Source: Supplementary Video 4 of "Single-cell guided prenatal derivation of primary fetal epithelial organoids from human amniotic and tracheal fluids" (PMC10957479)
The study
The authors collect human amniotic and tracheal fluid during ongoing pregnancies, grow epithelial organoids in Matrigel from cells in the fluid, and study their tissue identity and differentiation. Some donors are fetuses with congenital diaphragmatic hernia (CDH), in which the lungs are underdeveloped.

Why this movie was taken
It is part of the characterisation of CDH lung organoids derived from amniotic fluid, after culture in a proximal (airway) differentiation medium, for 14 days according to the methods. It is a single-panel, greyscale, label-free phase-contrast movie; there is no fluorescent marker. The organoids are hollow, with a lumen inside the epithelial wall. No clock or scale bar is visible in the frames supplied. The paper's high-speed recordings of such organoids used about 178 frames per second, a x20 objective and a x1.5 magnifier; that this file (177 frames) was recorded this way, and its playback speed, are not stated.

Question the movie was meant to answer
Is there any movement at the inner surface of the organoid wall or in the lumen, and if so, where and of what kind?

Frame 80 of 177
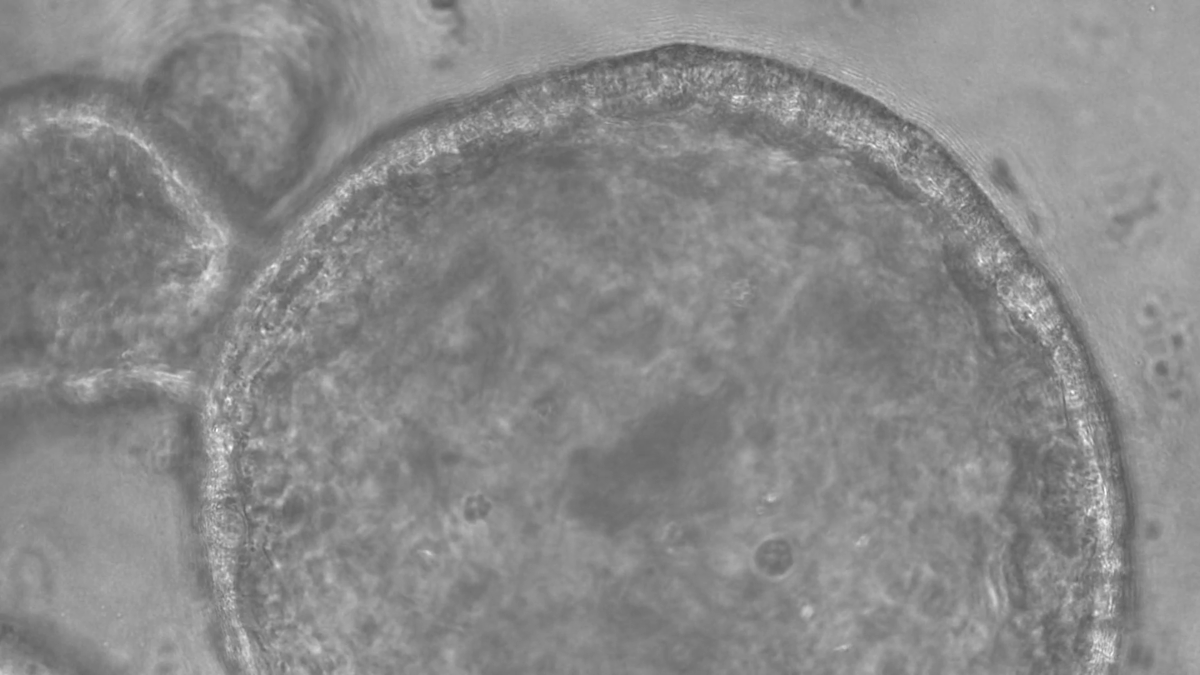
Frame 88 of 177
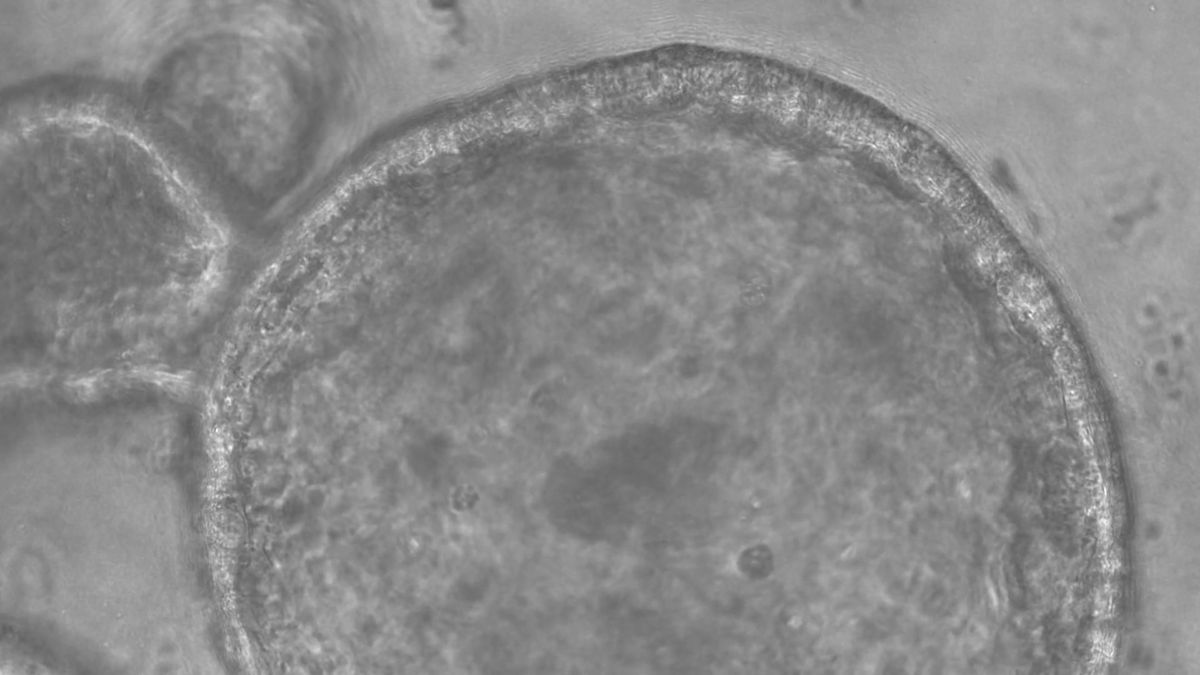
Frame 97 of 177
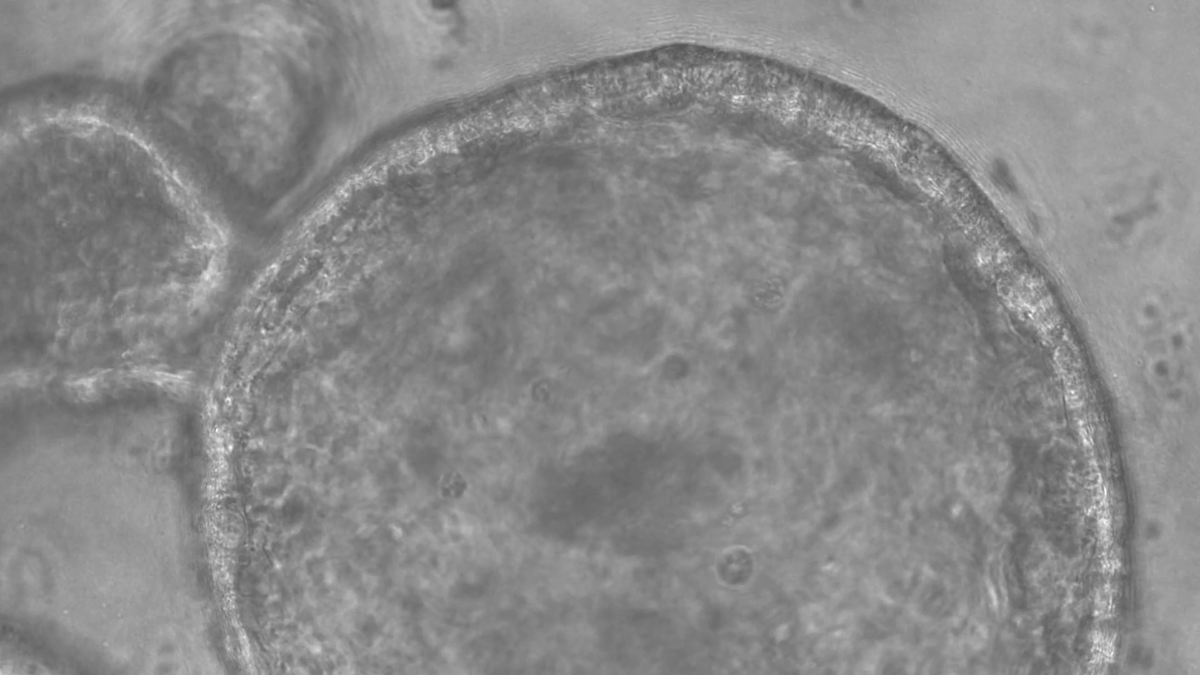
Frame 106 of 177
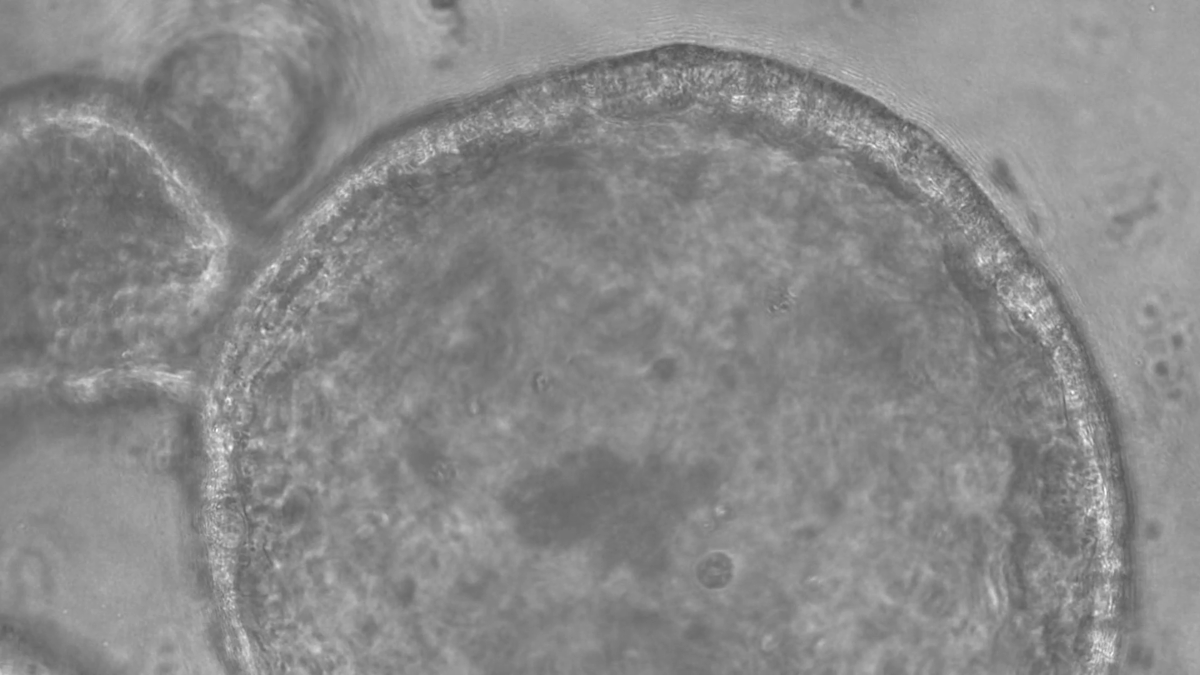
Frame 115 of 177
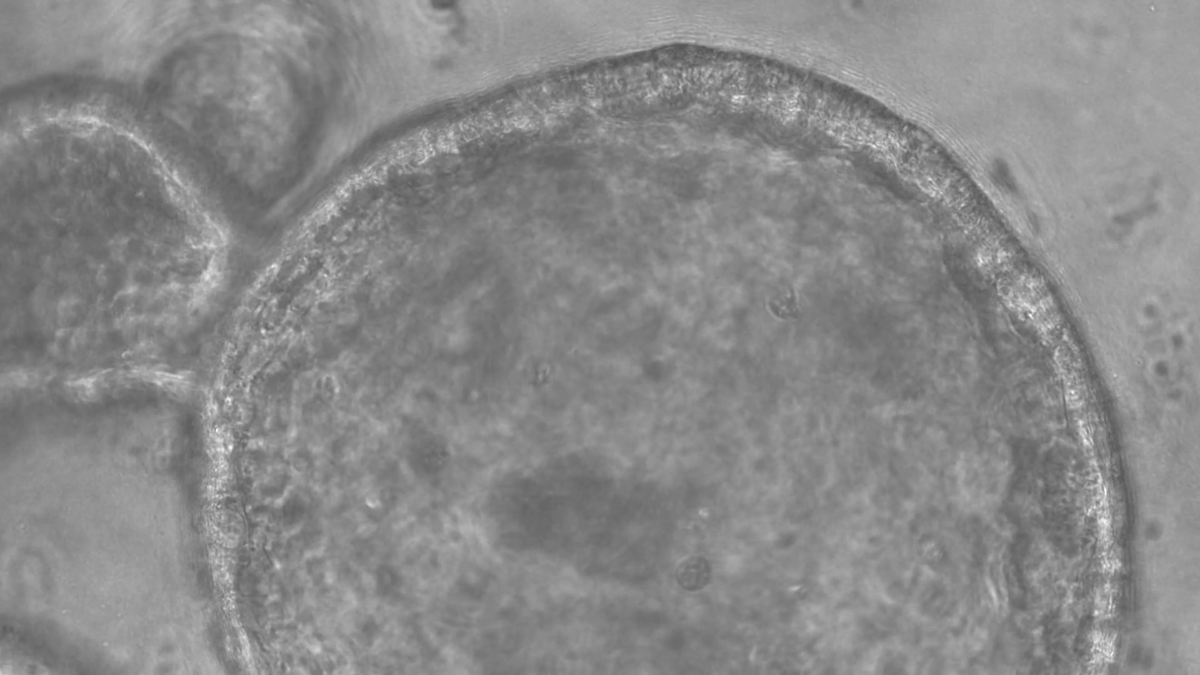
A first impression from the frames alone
A core body drifts against the turn expected of a single flat clockwise vortex. Seen: the small dark body moves steadily toward the ascending side and sinks slightly, with its downward component growing toward the end. The small refractile body had earlier climbed through almost the same projected region (about frames 72-115), and it then crosses back the other way. In one steady planar clockwise vortex, a body nearing the ascending side should turn upward. Inference: the two bodies lie in different depth layers with different flow, the rotation axis is tilted, the vortex centre wanders, or a weaker secondary cell exists. On an ordinary upright or inverted microscope gravity acts along depth, so settling would not explain in-plane sinking. Interest is fairly high because the notes treat the flow as one loop and this track does not fit easily.

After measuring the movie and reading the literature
Two debris particles cross head-on inside one organoid
In one film of one hollow lung organoid, a dark particle near the centre of the whirling contents drifts left and downward while a smaller one passes across its image the opposite way, so at that spot the swirl is probably not a single flat whirlpool.

The limits come first. This is one crossing, in one film of one organoid; depth was not measured, only guessed from focus; and my two automatic searches for crossings both missed the one I can see, so I cannot say how common they are [9,36].

The contents of the lumen circulate clockwise on screen: debris descends on the right, sweeps left along the bottom and climbs on the left [6]. Cilia are the likely motor, as the paper shows them in such organoids [14], but I did not resolve beating here [28].

The first reader's dark body is real. It drifts left, and by two trackers its downward speed rises from about 0.2 to 0.55-0.61 px/frame [34]. Its path bends anticlockwise, as do 5 of 55 long tracks in all; 40 bend clockwise [13]. The reader's comparison fails, however: the refractile body stays more than 100 px away and simply rounds the loop [7].

Better evidence lies in the same frames. A small body travels right and up towards the dark body, and a small dark body leaves on its other side still going right, while the dark body continues left [11,34]. If it is the same body, as both extrapolated segments suggest, the two must lie at different depths.

Does depth explain the core more widely? In part. Within 30 frames, opposed motion occurs in 0 of 47 same-focus samples and about 15% of 26 different-focus ones (p=0.024, resting on 3 track pairs) [36]. Splitting tracks by focus fits better than chance even with position matched (0 of 1000) [36]. But at longer lags same-focus samples also conflict (28% and 26%) and focus no longer matters (p=0.22 and 0.71) [36]. The centre shift alone is p=0.07, and the dark-layer field misses the late sinking [13]. Rigid carriage by the rolling aggregate does not explain it either [36]. So a layered core is likely, an oblique axis is a reasonable guess, and unsteady flow probably contributes.

In the control film, simultaneous neighbours off the aggregate were never opposed (0 of 95, 183 and 17 pairs) [20], though the same search is weak.

The paper reports 'whirling mucus and debris' and plots beat frequency; its figures, including the labelled stills in Extended Data Figs 5f and 6h, show no flow [15,21,22,37,38]. The nearest result I opened is the Kupffer's vesicle model with an oblique vortex line [29]; swirl in airway organoids is also known [35]. What remains new is a single counter-passing pair. Tracer beads with a fast focal series would settle it.

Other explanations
1. One planar steady vortex: about 5%. For: outer tracks agree at all lags (2-7% strongly opposed) [9]. Against: the crossing [11,34] and the core conflicts [9,36].
2. Unsteady or wandering centre as sole cause: about 25%. For: same-focus conflicts appear only after 30 frames (0 of 47, then 0.28) [36]; 0 of 22 strongly opposed pairs at <8 frames [9]. Against: centre not detectably different between thirds of the movie, though intervals are wide [12]; it cannot by itself make overlapping bodies move oppositely, so the crossing would have to be misread.
3. Carriage by the rolling aggregate: about 15% as main cause of the late sinking. Tested: rigid rotation with the aggregate predicts (-0.40,+2.26), (+2.00,+2.77), (+0.03,+0.67), (-0.22,+0.25) px/frame in four successive windows; observed vx is about -1 or faster and vy rises from 0.2 to 0.6 [34,36]. It does not match; a weaker fluid coupling is untested.
4. Secondary cell: about 10-15%. Small clockwise loops near (700,200) and (750,330) [6,7]; no counter-rotating cell resolved.
5. Fixed wall feature, drift or compression: <3% [1,7,34].
6. In-plane settling: not expected; inverted microscope [14], so gravity acts along depth.

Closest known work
Nearest: PMC4980428 (opened, keyword passages [29]), a 3D model of cilia-driven flow in the zebrafish Kupffer's vesicle. For untilted cilia the vortex centreline points at the cilia cluster and would carry 'particles moving in and out of the coronal midplane'; the off-centre vortex was seen in experiments it cites. Same: a closed ciliated cavity with an oblique vortex line. Differs: monocilia, zebrafish, a model. Left as new: one observed counter-passing pair in a human lung organoid.
PMC8647008 (opened, keyword passages [30,35]): cystic human airway organoids with beating luminal cilia; no mucosal swirl in organoids of four PCD patients. Same: swirl as readout. Differs: no tracking or 3D flow in the passages read.
PMC10957479 (source, opened [14,22]): whirling debris only.
Not opened: PMC5799192 [25], PMC12779159 [17].

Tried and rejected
First tracking script returned no output [4]; rerun at half resolution [6]. Track 'Rf' jumped between two bodies after about f120 and was dropped [7]. Automatic search for simultaneous opposed pairs found 1 weak pair by the aggregate and not the known crossing [9]. Gap-bridging search: 4 of 69 meeting pairs flagged in the main movie, unchecked and again not including the known crossing, so it fails its positive control and no rate of crossings is given [36]. Rigid-body carriage by the aggregate did not fit [36]. Halo size irregular [9]. Wall spectra showed no clean 12-13 Hz peak (mild power near 9-11 Hz at the left wall if 178 frames/s), so recording rate and beating were not confirmed [28].

